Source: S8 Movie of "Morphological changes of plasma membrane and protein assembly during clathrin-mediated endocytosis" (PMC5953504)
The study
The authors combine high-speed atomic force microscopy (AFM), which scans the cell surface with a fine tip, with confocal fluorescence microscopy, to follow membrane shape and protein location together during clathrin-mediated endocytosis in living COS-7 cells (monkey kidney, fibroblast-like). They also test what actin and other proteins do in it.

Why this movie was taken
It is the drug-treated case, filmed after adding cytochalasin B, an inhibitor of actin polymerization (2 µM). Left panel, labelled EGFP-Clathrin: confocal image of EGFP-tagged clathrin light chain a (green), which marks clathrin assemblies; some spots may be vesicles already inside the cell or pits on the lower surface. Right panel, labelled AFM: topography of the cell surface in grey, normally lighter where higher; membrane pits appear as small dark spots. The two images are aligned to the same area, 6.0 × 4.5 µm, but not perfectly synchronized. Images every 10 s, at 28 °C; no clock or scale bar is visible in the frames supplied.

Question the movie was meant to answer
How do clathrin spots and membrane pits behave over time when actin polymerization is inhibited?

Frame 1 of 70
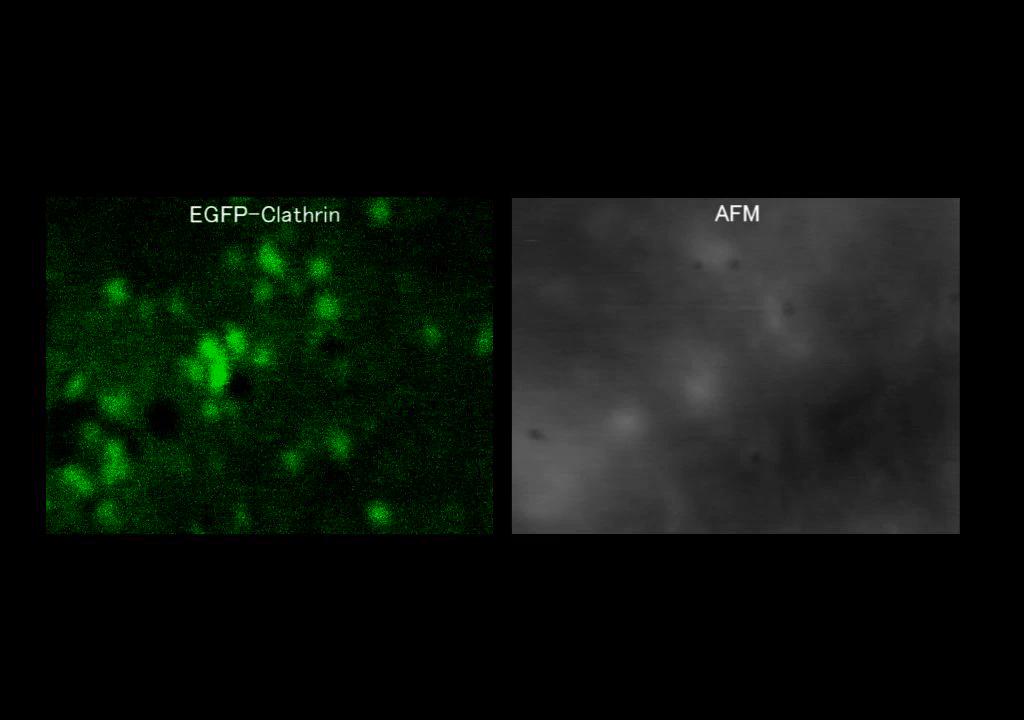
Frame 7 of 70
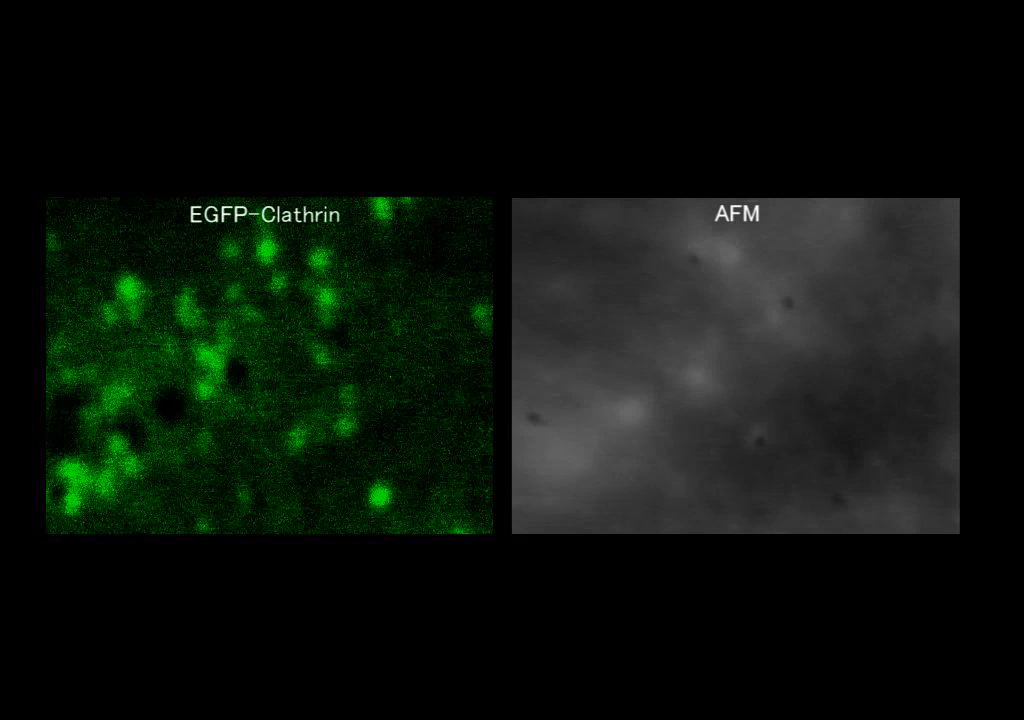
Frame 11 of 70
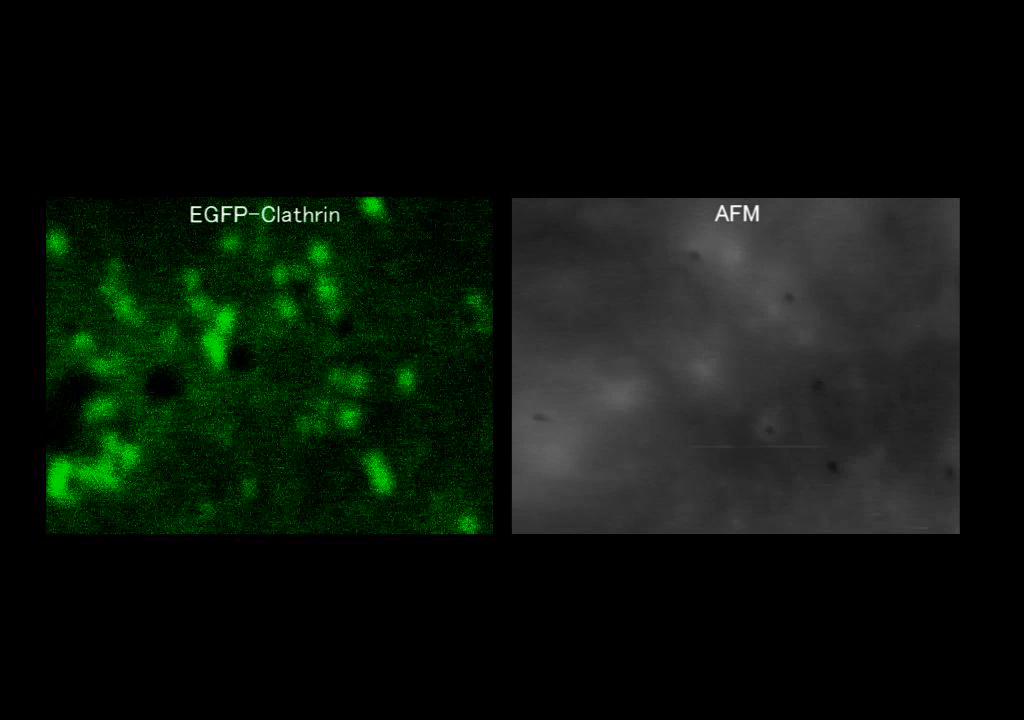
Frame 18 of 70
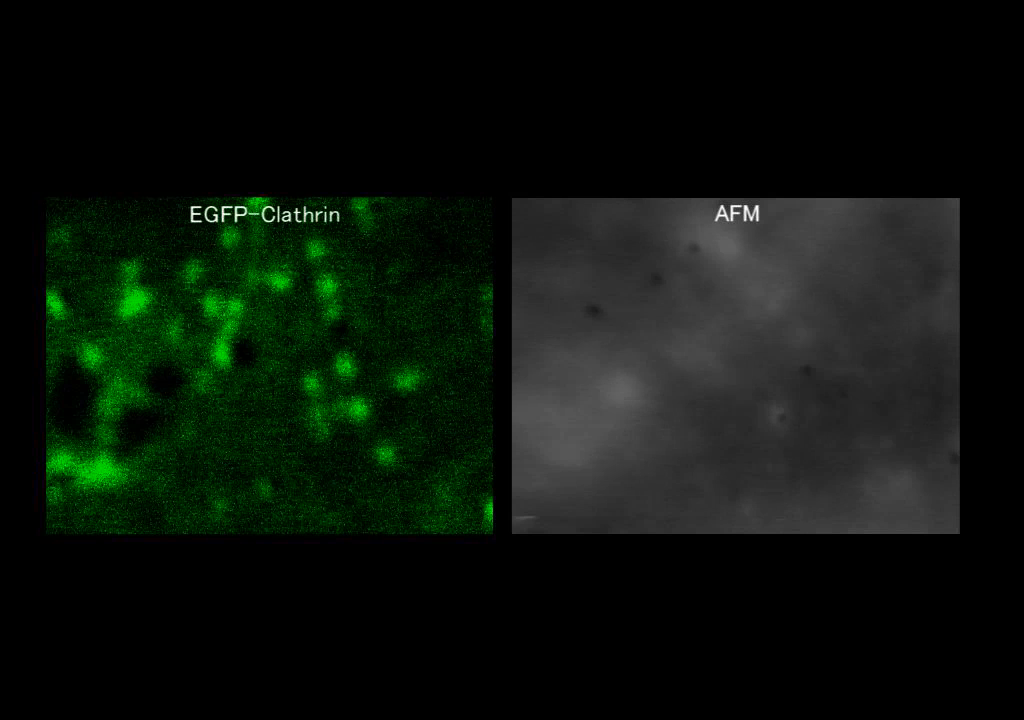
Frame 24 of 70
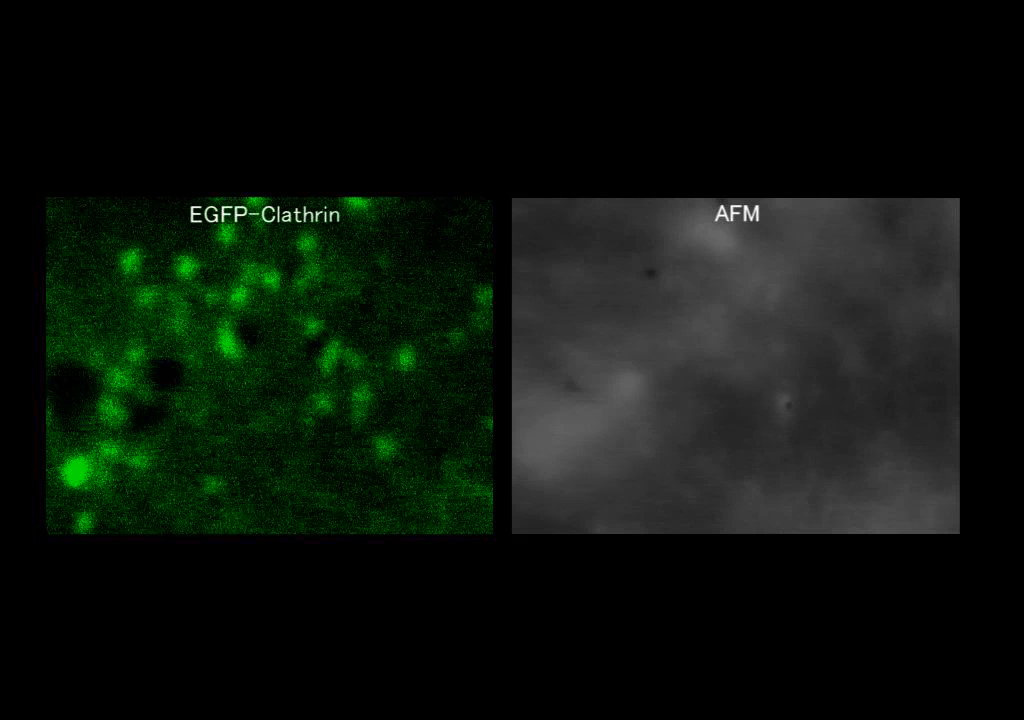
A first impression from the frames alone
Surface and interior move together with a gradient, as if the cell were compressing toward one side. Landmarks in both channels shift toward the upper edge, and by unequal amounts. By eye over about 150 s, the bright lower clathrin spot moves about 0.7 µm, the rimmed pit and the left gap about 0.5 µm, the central gap about 0.4 µm, and spots and the pit near the upper bump about 0.2 µm. Stage drift should move everything equally. A graded shift in two independently acquired images suggests real deformation, roughly 10-15% shortening along this axis. Pits therefore form in a flowing, contracting cell, which could change membrane tension and pit turnover. Residual actomyosin contraction or collapse after cytochalasin is a guess. It also means the later pit-plus-coat shifts need a field-wide baseline subtracted.

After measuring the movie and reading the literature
Drug-treated cell surface shortens as it flows
In one cytochalasin-treated cell, the surface seen by AFM and several clathrin spots and gaps move toward one edge, faster the farther they are from it, so this patch shortens by about 5% per minute along that direction instead of simply drifting.

The first reader saw landmarks in both panels shift toward the upper edge by unequal amounts. In this one field that is right. Over frames 1-18 objects near the top rise about 0.2-0.3 µm, the central gap 0.43, the left gap 0.51, the rimmed pit 0.54 and its clathrin spot 0.61 µm. Vertical separations shrink in 18 of 19 landmark pairs, by a median 13%. Straight-line distances, immune to rotation, fall in 15 of 20; five grow, by up to 20%, because the rimmed pit and coat also slide sideways. So the patch shortens along one axis, with shear or stretch; loss of area is not established.

Block correlation of the AFM surface gives 4.7 ± 0.2% shortening per minute, and none for a synthetic uniform shift. Five hand-followed confocal landmarks give 6.1 ± 1.6%. Two measurements pull the other way. The 24 automatically linked clathrin spots show no significant gradient, and the lower-left confocal moves at less than half the speed of the surface above it. "Surface and interior move together" is therefore only partly right. AFM compression stays negative in 11 of 11 time windows but varies from 1.4 to 6.9% per minute.

The two scanners are independent, so real deformation is very likely, about 0.9. Tip dragging has not been tested; S4 Fig shows that tip settings alter pits.

The cause is open. No pre-drug or unscanned recording of this cell exists among the movies, and myosin was not tested. None of five other movies shows sustained AFM shortening along the flow. That includes S5, the only other cytochalasin movie, where local compression of up to 4.3% per minute alternates with stretch. Untreated S2 flows two to three times faster with little AFM strain. Ordinary retraction is as likely as a drug effect.

The paper does not report the deformation. It treats drift as one average displacement (Fig 4) and shows cytochalasin pits as crops of 0.5-0.6 µm (Figs 6, 7, S9). Retraction and shrinkage under actin inhibitors are known at larger scale (PMC12386929); only the local measurement is new. Its practical value is modest: pit and coat displacements in this movie should be judged against a local velocity field, not a single average. Any effect on membrane tension or pit lifetime is untested.

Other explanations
1. Rigid stage drift or rotation alone: excluded for the gradient (straight-line distances change from -14.5 to +19.5%). A uniform drift may still be added, so the true zero of motion is unknown. About 2%.
2. AFM scanner creep or distortion: cannot act on the confocal, where five landmarks give the same shortening, and the AFM gradient is present before and after the interruption at frames 20-21. About 3%.
3. Tip dragging the sample: not tested, could move both channels. S4 Fig shows a 5% drive-amplitude change altering pit diameter by 9%, so tip force matters. Low AFM strain in untreated, equally scanned S1, S2 and S9 is indirect evidence against. About 15% as a contributor.
4. Ordinary retraction or migration unrelated to the drug: untreated S2 flows faster (360-490 nm/min) and S5-before shrinks mildly (divergence 0 to -2.2%/min). About 40%, as likely as a drug effect on present evidence.
5. Top-view projection of a surface that steepens or bulges: height display is uncalibrated, so part of the shortening could be slope change. About 20% as a contributor.

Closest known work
Nearest opened: PMC12386929 (passages). 1 µM cytochalasin D or latrunculin B disrupts actin and causes lamella retraction and, later, partial cell shrinkage. Same: cells shrink under actin inhibitors. Differs: focal adhesions, whole-cell scale, hours, no surface strain or clathrin.
PMC5299216 (passages): surface beads on 3T3 lamellipodia slow sharply with cytochalasin D; cites earlier work in which flow only partly slows. Differs: lamellipodium, and the drug slows the flow.
PMC5953504 (source, opened): same movie; deformation not reported.
PMC10393992 (opened by word search for drift, cytochalasin, contract, flow; no match).
PMC12849310 (abstract only): in detached Dictyostelium, surface particles do not follow cortical flow.
Left as new: only the measured sub-cellular strain of one patch, in surface and clathrin channels together.

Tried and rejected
My first draft took falling vertical separations for falling distances. Rechecked with straight-line distances: 5 of 20 grow, so the claim was narrowed to shortening along one axis.
Whole-field automatic linking: spot gradient not significant; pit fit spoiled by three fixed-label tracks.
First S2 AFM fits failed or truncated because motion neared or exceeded the search range (two windows with no fit); repeated with a wider range.
Confocal strain as a between-movie control rejected: untreated S2 confocal is as strained as S8.
S9 clathrin and AFM heights not used. Searches for cytochalasin-driven cortical contraction found nothing closer.

